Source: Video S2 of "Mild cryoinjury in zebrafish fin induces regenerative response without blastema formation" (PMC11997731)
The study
The authors apply several kinds of injury to the fins of zebrafish and test which of them switch on regeneration-response enhancers and regeneration genes. One is a local cryoinjury: a fine steel needle cooled in liquid nitrogen is touched to the fin surface for 15 s.

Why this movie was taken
It is part of assessing what the cryoinjury does to the tissue. The fish is Tg(gata1:mRFP), in which red blood cells are fluorescent, so the signal reports blood cells and their movement; vessel walls are not labelled. It is shown in a red-to-yellow display. Single panel, live anaesthetised fish on agarose, fluorescence stereomicroscope, 3 days post injury (dpi). Videos were captured for 5 s; frame interval and scale are not given. Opening frames carry a label, a dashed circle (probably the cryoinjured region, as in the paper's figures) and white and yellow arrowheads marking two sites also marked in a companion video at 1 dpi. These overlays are absent from the last frame.

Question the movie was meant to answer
What is the state of blood flow in and around the cryoinjured area at 3 dpi, including at the two marked sites?

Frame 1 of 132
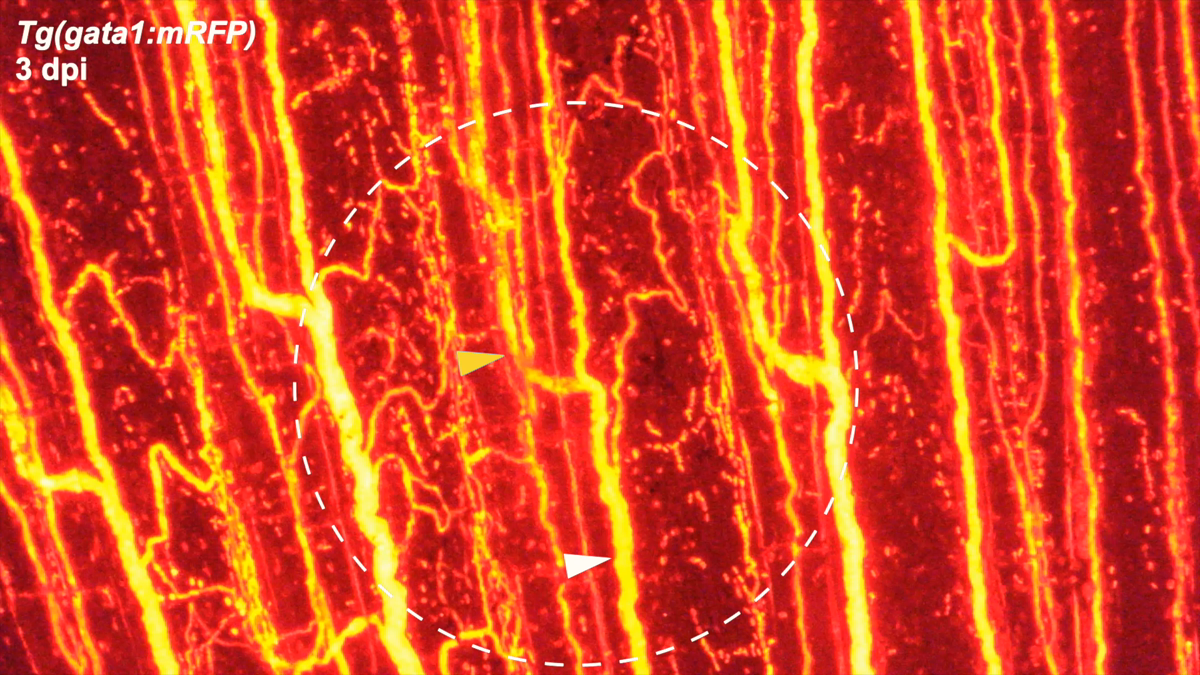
The fin is a sheet of bony rays joined by soft inter-ray tissue. In zebrafish fins generally, an artery inside each ray carries blood toward the tip, and it returns through veins along the ray's flanks, with finer vessels linking rays across the soft tissue. Here gata1:mRFP marks the red cells, so a vessel shows only where they fill it, and an empty or plasma-only vessel would be missed. Freezing can kill endothelium, clot blood and make vessels leak, so the movie asks whether red cells move through the injured patch three days later.

Red cells now occupy long vessels that cross the presumed injury circle without an obvious break, including those at both arrowheads and the bridge between them. Several trunks thicken where branches join, and the rays appear to converge the same way, so these are probably veins draining toward the fin base. Between the rays, red cells fill winding vessels and also appear as single grains or short rows. Those could be sparse cells in capillaries, stalled cells or leaked ones; similar grains outside the circle mean they are not specific to injury. The vessels are thus filled with red cells, but one still cannot distinguish flowing from stagnant blood.

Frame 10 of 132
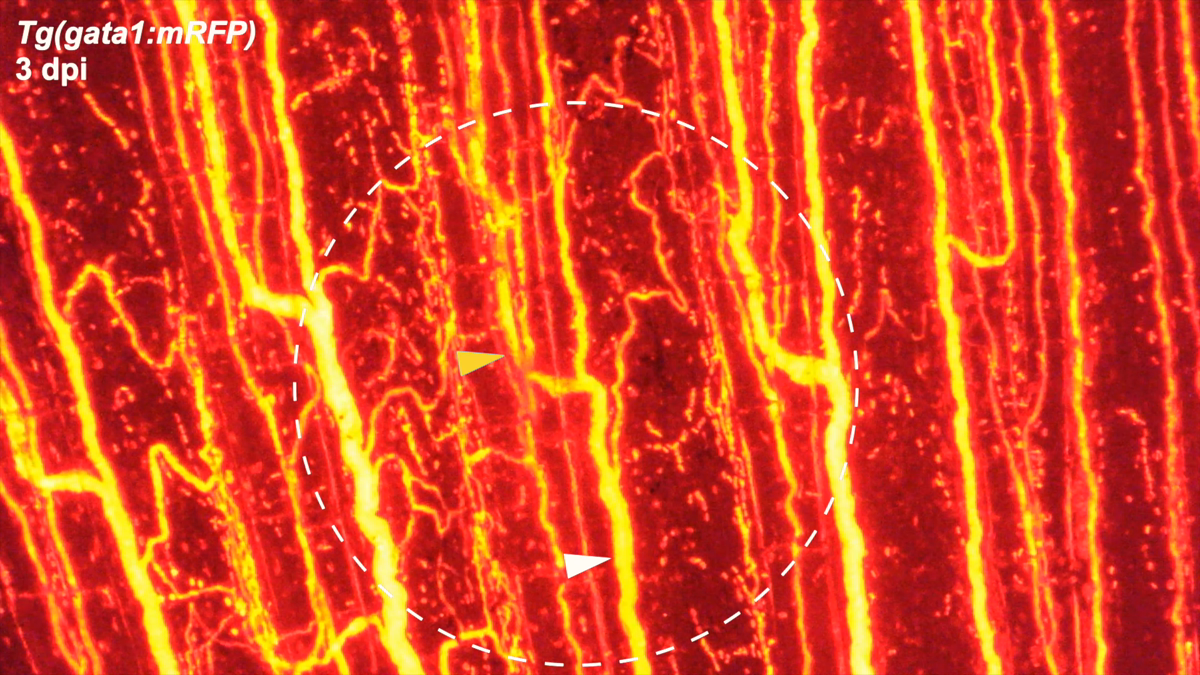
Red cells are already moving inside the injured patch. In the soft tissue beside the white arrowhead's ray, a few well-spaced cells shift toward the fin base one behind another, as they would in a capillary barely wider than themselves. At least one fine vessel there is therefore open and perfused.

Red cells also enter the arched capillary just outside the patch. A fresh row appears against the neighbouring ray and turns down into the arch, while the tail of the row ahead draws away from it toward the trunk at the circle's edge. That order suggests that blood crosses from the neighbouring ray toward the injured side, with a stretch of plasma between the two rows.

The large vessels, including the two marked ones and their bridge, stay continuously filled and keep their calibre. Packed cells blur into an even column over this third of a second (if the full 5 s is shown), so little can be read there yet. Most single grains between the rays hold their places, inside and outside the circle, so these cells are stalled, leaked or only creeping, and freezing alone need not explain them.

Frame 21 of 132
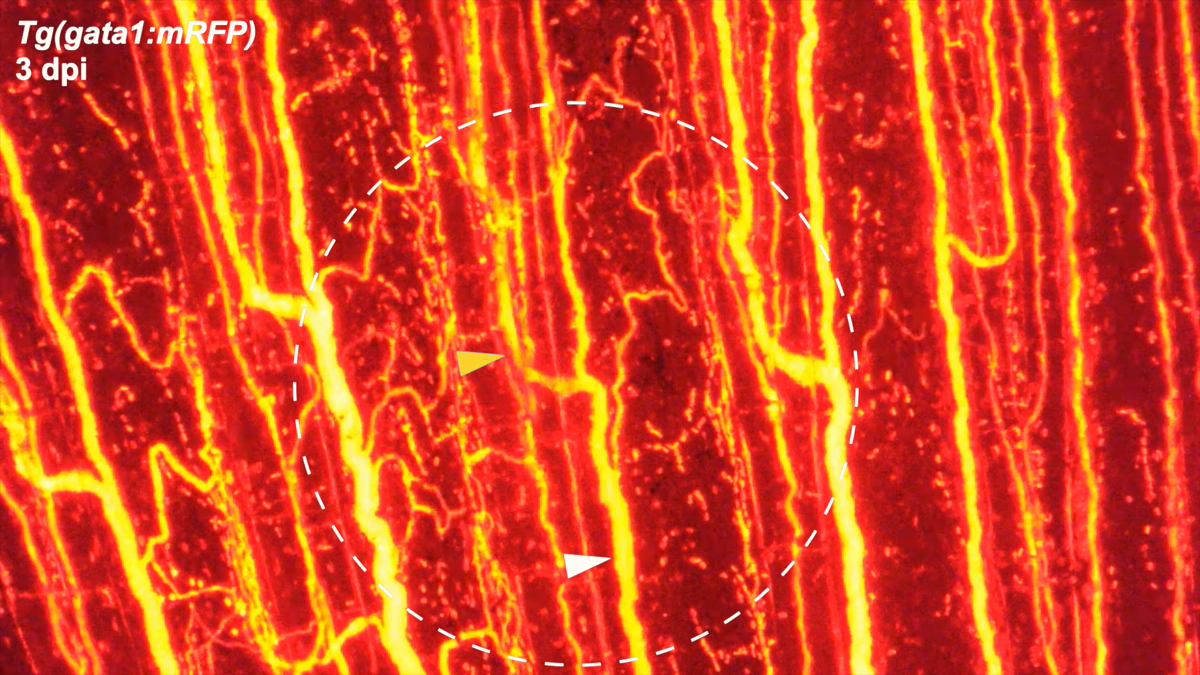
Red cells are flowing through the marked region, from the yellow-arrowhead vessel across the short bridge toward the white-arrowhead trunk. The column at the yellow end of the bridge thins first; this sparse stretch then shifts to the middle of the bridge while the yellow end fills again behind it, all within about 0.4 s (if the full 5 s is shown). A clot would hold its shape and a vessel wall could not remodel that fast, so a stretch richer in plasma is being carried along. Fainter dense and sparse stretches also drift toward the fin base in the column above the yellow arrowhead and in the other column that joins the trunk. That direction suits veins. No single cell can be followed in these crowded columns, so their true speed remains unknown.

In the arched capillary outside the circle, the fresh row from the neighbouring ray catches up with the one ahead and closes the gap. Most scattered cells between the rays still hold their places while these columns move, so they lie outside the main stream, whether stalled in capillaries or leaked.

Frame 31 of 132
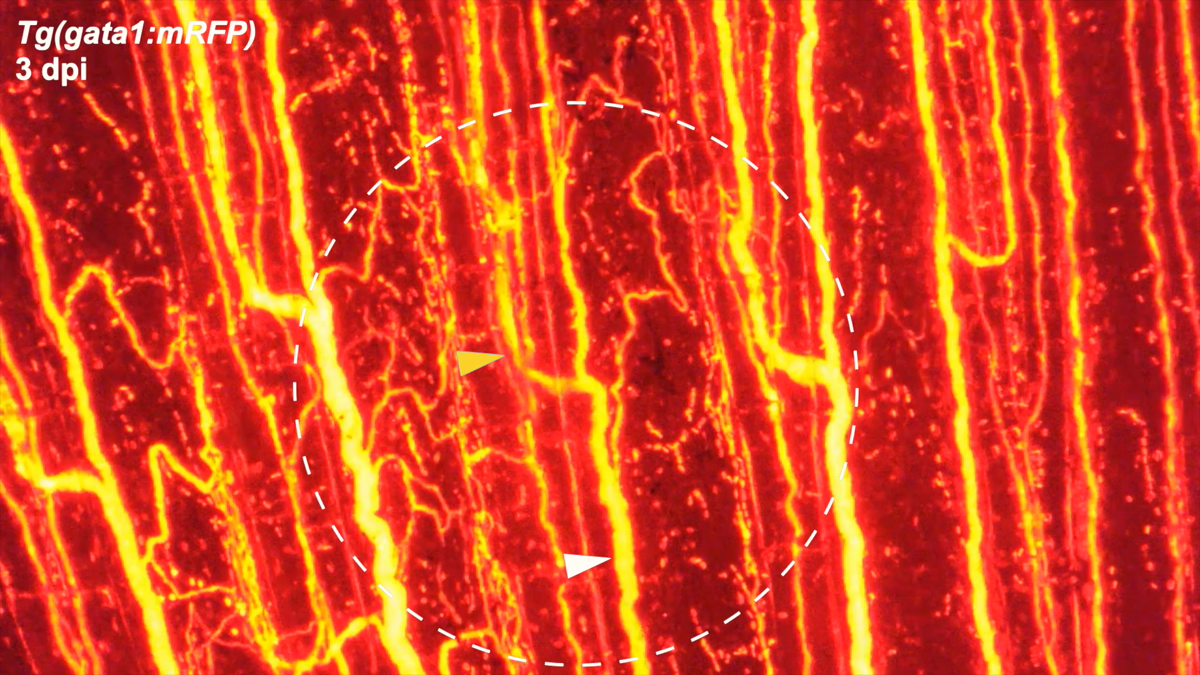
Red cells keep crossing the bridge between the marked sites. The sparse stretch reaches the half nearest the white-arrowhead trunk, and a fuller column follows it from the yellow side. In that trunk, faint dense and sparse stretches now also drift toward the fin base. The route therefore carries flowing blood rather than a static clot, although what drifts visibly may be the slower cells near the wall, and the mid-stream may be faster.

Near the opposite edge of the circle, a row of cells begins to advance through a winding capillary toward the large trunk there, so flow inside the patch is not limited to one vessel.

The arched capillary outside the circle thins at its end against the neighbouring ray and then fills from that end again. One brighter cell appears to leave at the arch's low bend into a side branch heading toward the fin base. Most scattered cells between the rays do not travel, so any traffic there is very slow or stopped.

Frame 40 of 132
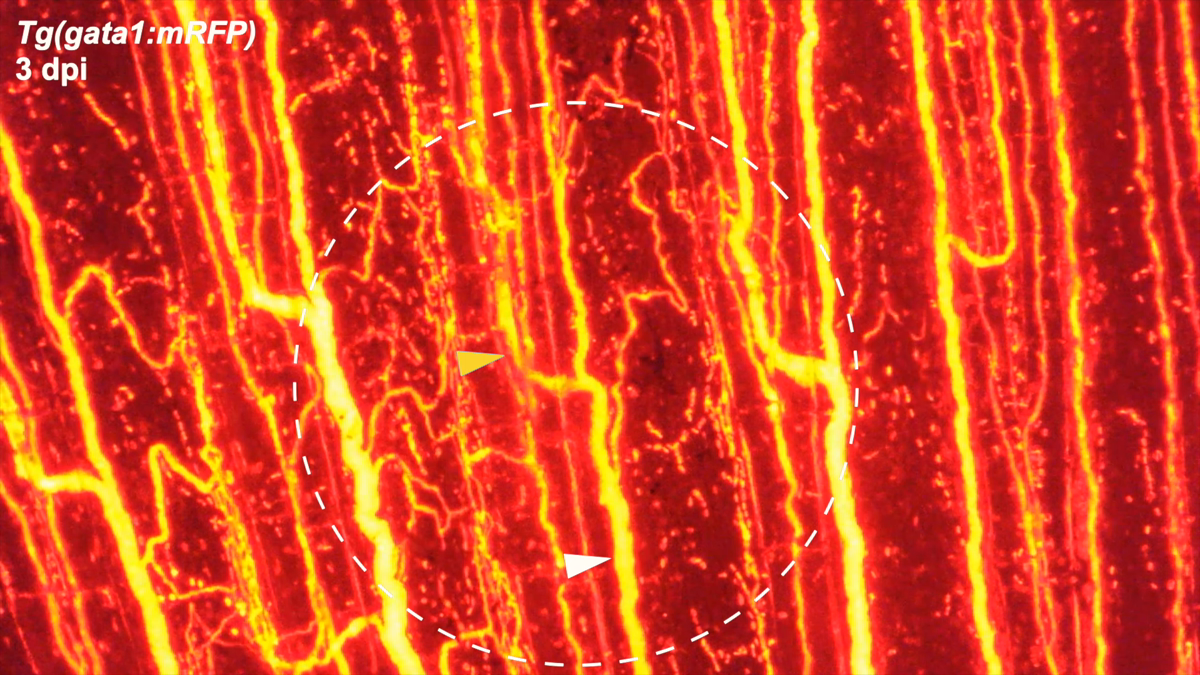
Red cells continue to flow through the marked route, with small dense and sparse stretches drifting toward the fin base in the white-arrowhead trunk and in both columns that join it (about a third of a second, if the full 5 s is shown). The bridge stays joined to its trunks. Neither trunk narrows or piles up cells on one side of the patch, as a local plug might cause.

In the arched capillary outside the circle, the row's tail leaves the low bend and climbs toward the top of the arch, while a new row comes down beside the neighbouring ray and reaches the bend. A cell-poor stretch now separates them. Plasma with few cells probably fills it, so the capillary is not closed. Inside the circle, the row in the winding capillary near its opposite edge keeps advancing toward the trunk.

Most scattered cells between the rays have now kept their places for about 1.5 s, inside and outside the circle. That fits cells lodged in capillaries or leaked into tissue, though very slow creep is still possible.

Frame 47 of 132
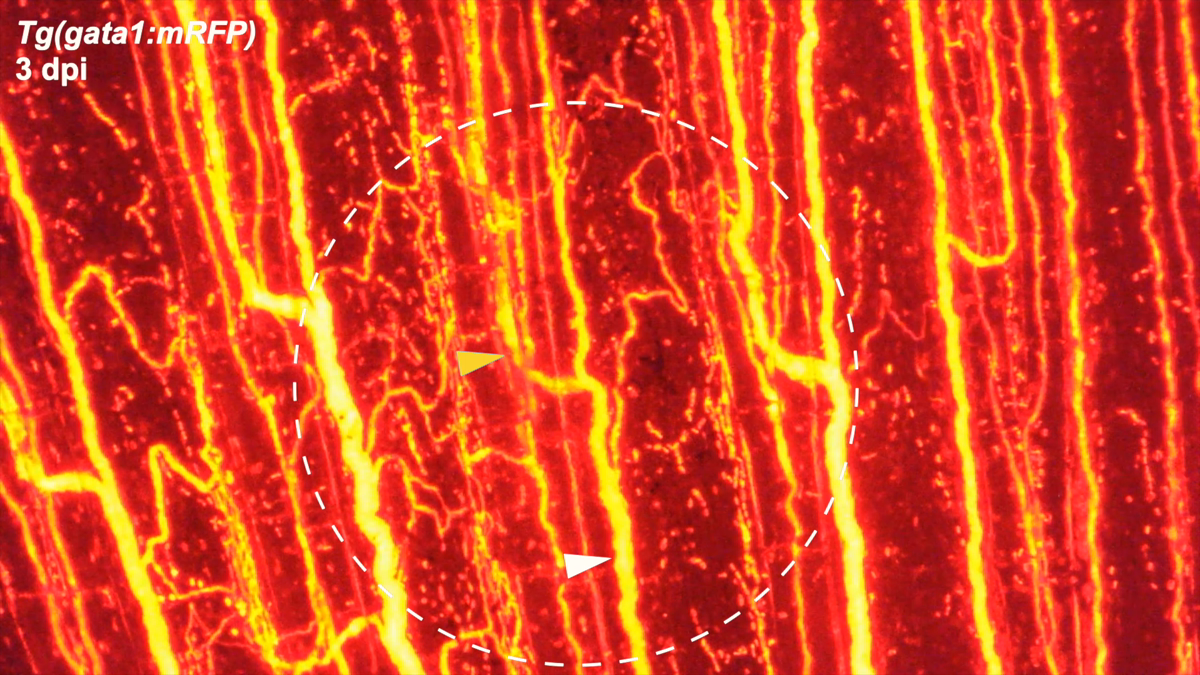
Red cells are advancing through the arched capillary just outside the injured patch, from the neighbouring ray inward. The row at the low bend runs up the slope and meets the row over the top of the arch, closing the gap within about a tenth of a second (if the full 5 s is shown). Nearby stationary cells look the same, so a focus change is unlikely. Red cells have entered a segment that held plasma or very few cells, since a new vessel could not form in a fraction of a second. Cells pass in trains, perhaps because they are shared unevenly where this capillary branches off or because driving pressure varies; this interval cannot separate those causes.

Inside the circle, a denser stretch drifts toward the fin base along the white-arrowhead trunk, and single cells keep filing through the capillary beside that ray. The marked vessels and their bridge stay filled without a lasting gap, so the marked route is both open and flowing.

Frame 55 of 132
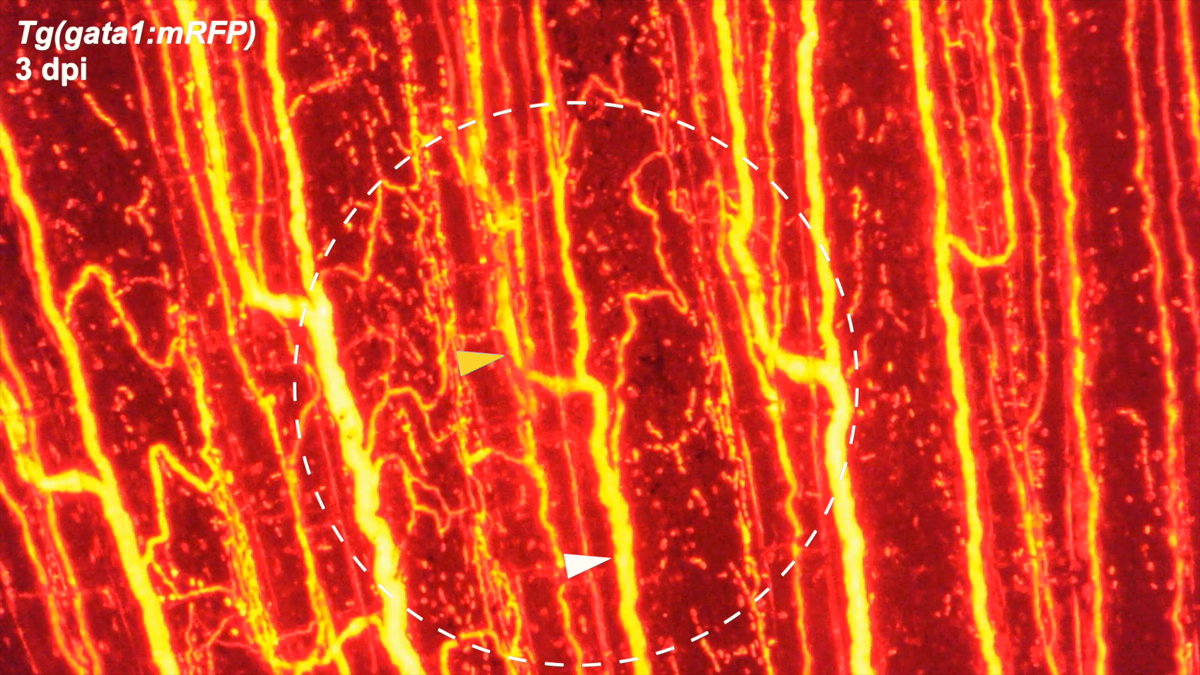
Red cells are spacing out in the arched capillary just outside the injured patch. The stretch beside the neighbouring ray and the low bend thin first, as the tail of the train draws inward, and a short cluster then comes down beside that ray toward the bend. Another break opens on the arm nearer the circle, so the row becomes several pieces rather than disappearing, while stationary cells around it look unchanged. The trains are thus separated by plasma, which this reporter cannot show, and the capillary itself need not have closed. While filled, the outer part of the row looks smooth and faint, as fast cells smeared during an exposure would, whereas stalled or leaked cells stay as distinct grains.

Inside the circle, dense and sparse stretches continue to drift toward the fin base in the white-arrowhead trunk, and a slight thinning appears at the yellow end of the bridge. Neither marked vessel develops a lasting gap, so flow through the injured patch continues.

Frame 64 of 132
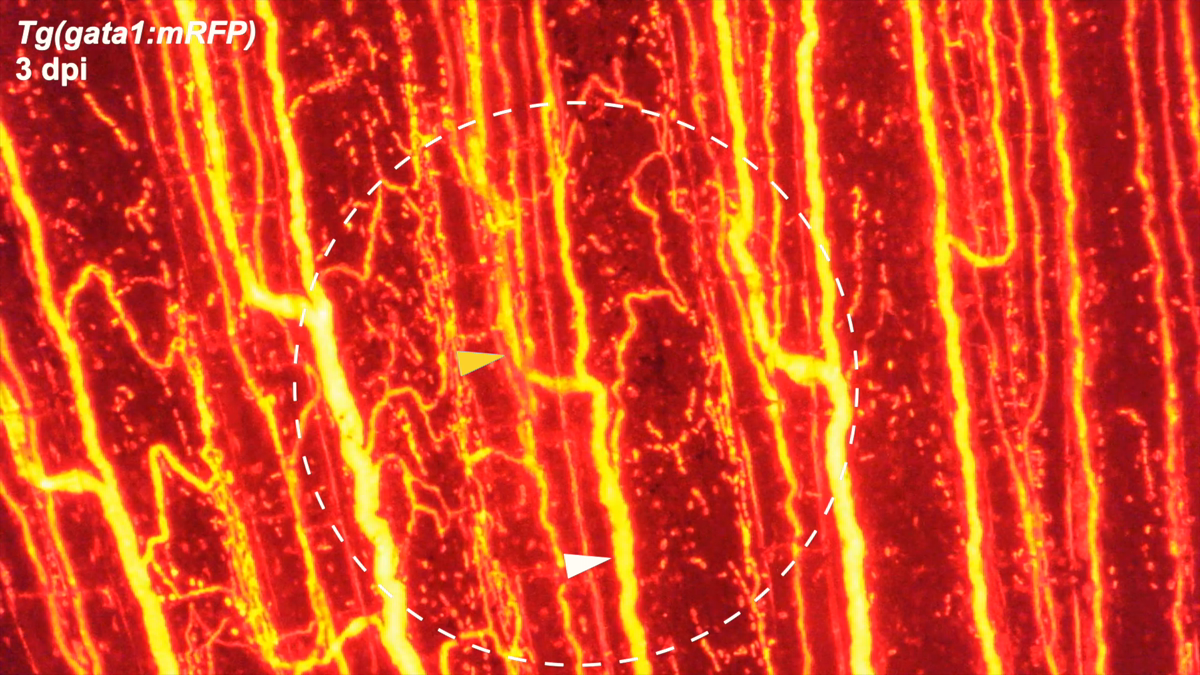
Red cells refill the arched capillary just outside the injured patch, again from the neighbouring ray inward. Cells turn the low bend, join the row on the outer slope within a few frames and make the arch continuous; then their tail leaves the bend while the arm nearer the circle fills. The capillary therefore stayed open while its cells were sparse, and another train followed a stretch of plasma. Successive trains enter at the same end, which suggests a steady direction with an uneven supply of cells. Their spacing is too irregular here to assign to a heartbeat.

Inside the circle, separate red cells file toward the fin base in the capillary beside the white arrowhead's ray. They run quickly at its tipward end and slow and bunch farther along, as in a narrow or more resistant segment. Dense and sparse stretches also keep drifting toward the base in the marked vessels. Most scattered cells still hold their places, so they remain apart from this traffic.

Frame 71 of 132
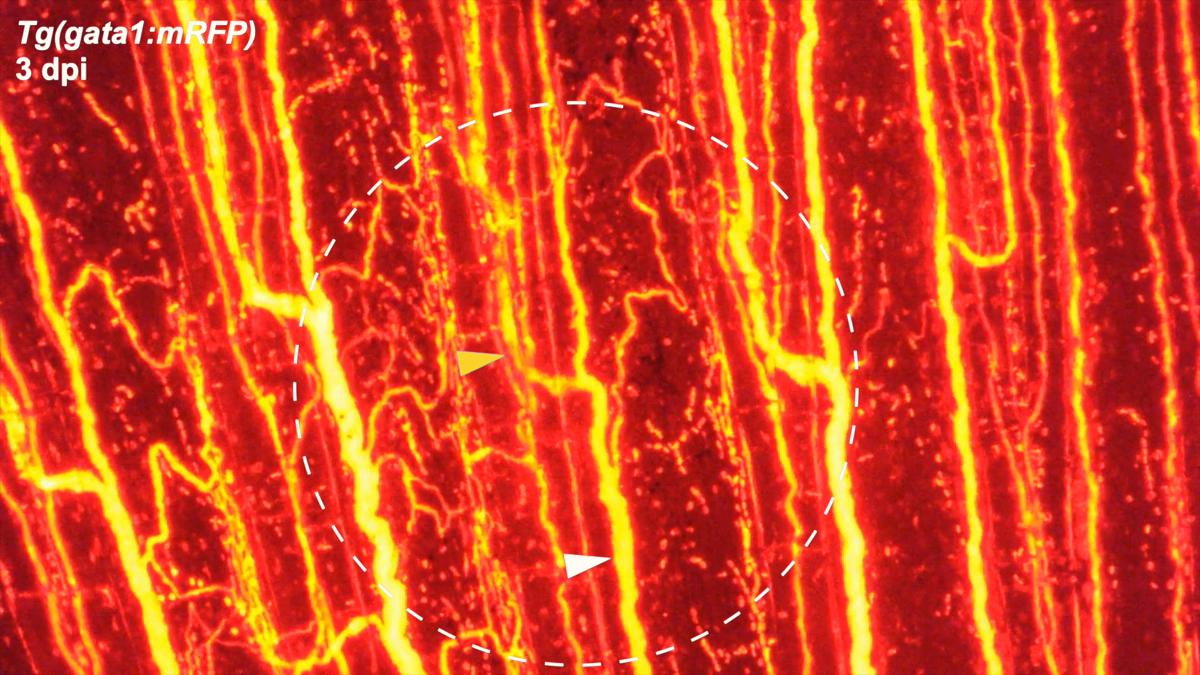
Red cells enter the arched capillary again beside the neighbouring ray, just outside the injured patch. A new row comes down that side and turns the low bend, while the previous train has moved over the top of the arch and fills the arm leading to the trunk at the circle's edge. Only a few cells lie on the slope between, probably in plasma. The outer segment has now filled, emptied and refilled several times, which argues against a closed or clotted capillary and again shows travel toward the injured side. A brighter cell at the bend begins to part from the row, probably entering the side branch that leads toward the fin base.

Inside the circle, the bridge between the arrowheads stays joined to its trunks, and its slight unevenness shifts from the yellow side toward the white-arrowhead trunk. With the continued filing of single cells through the capillary beside that trunk, this supports blood flow through the patch. Most scattered cells stay in place.

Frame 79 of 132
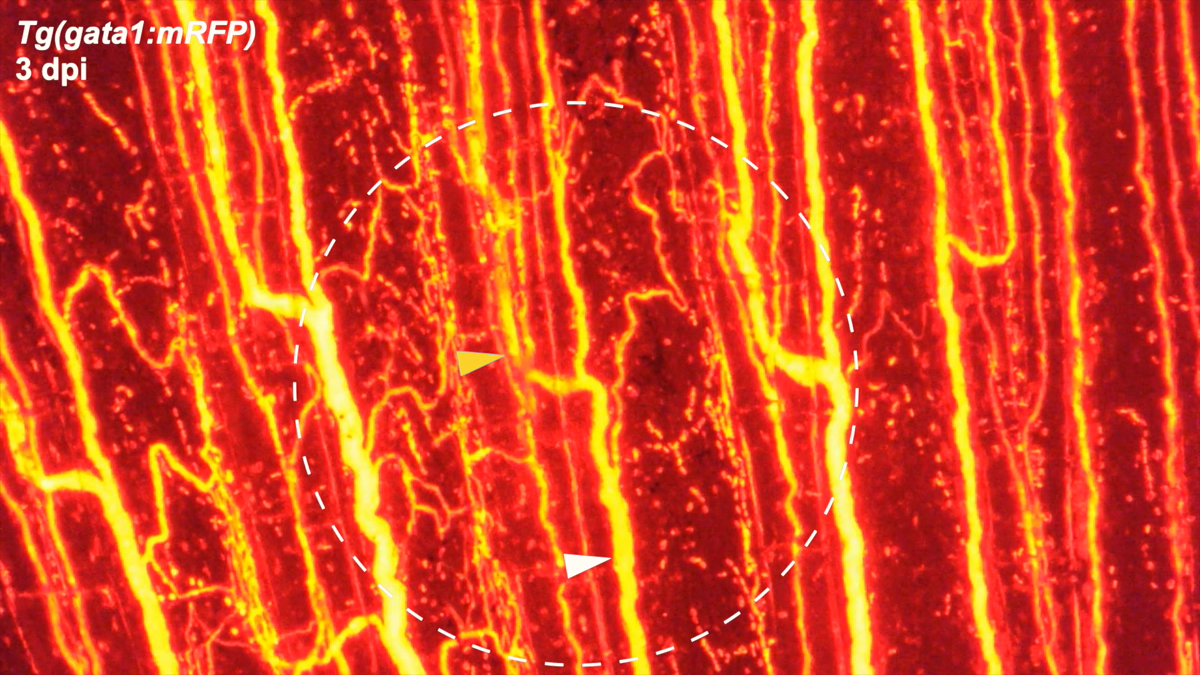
Red cells now fill the whole arched capillary just outside the injured patch. The new row had been waiting at the low bend; it runs inward up the slope and joins the row ahead within one or two frames, and the arch then stays continuous for the rest of this interval (about 0.3 s in all, if the full 5 s is shown). A denser train has followed the spaced-out cells. The brighter cell at the bend moves off down the side branch, so the arch probably divides there and shares its cells unevenly, which could itself produce the changing supply.

Inside the circle, the column in the bridge between the arrowheads looks more even again while its trunks stay full, as a better-packed stretch of cells passes. Single cells keep filing through the capillary beside the white-arrowhead trunk. Scattered cells between the rays still hold their places, so most of the soft tissue's red cells take no part in this flow.

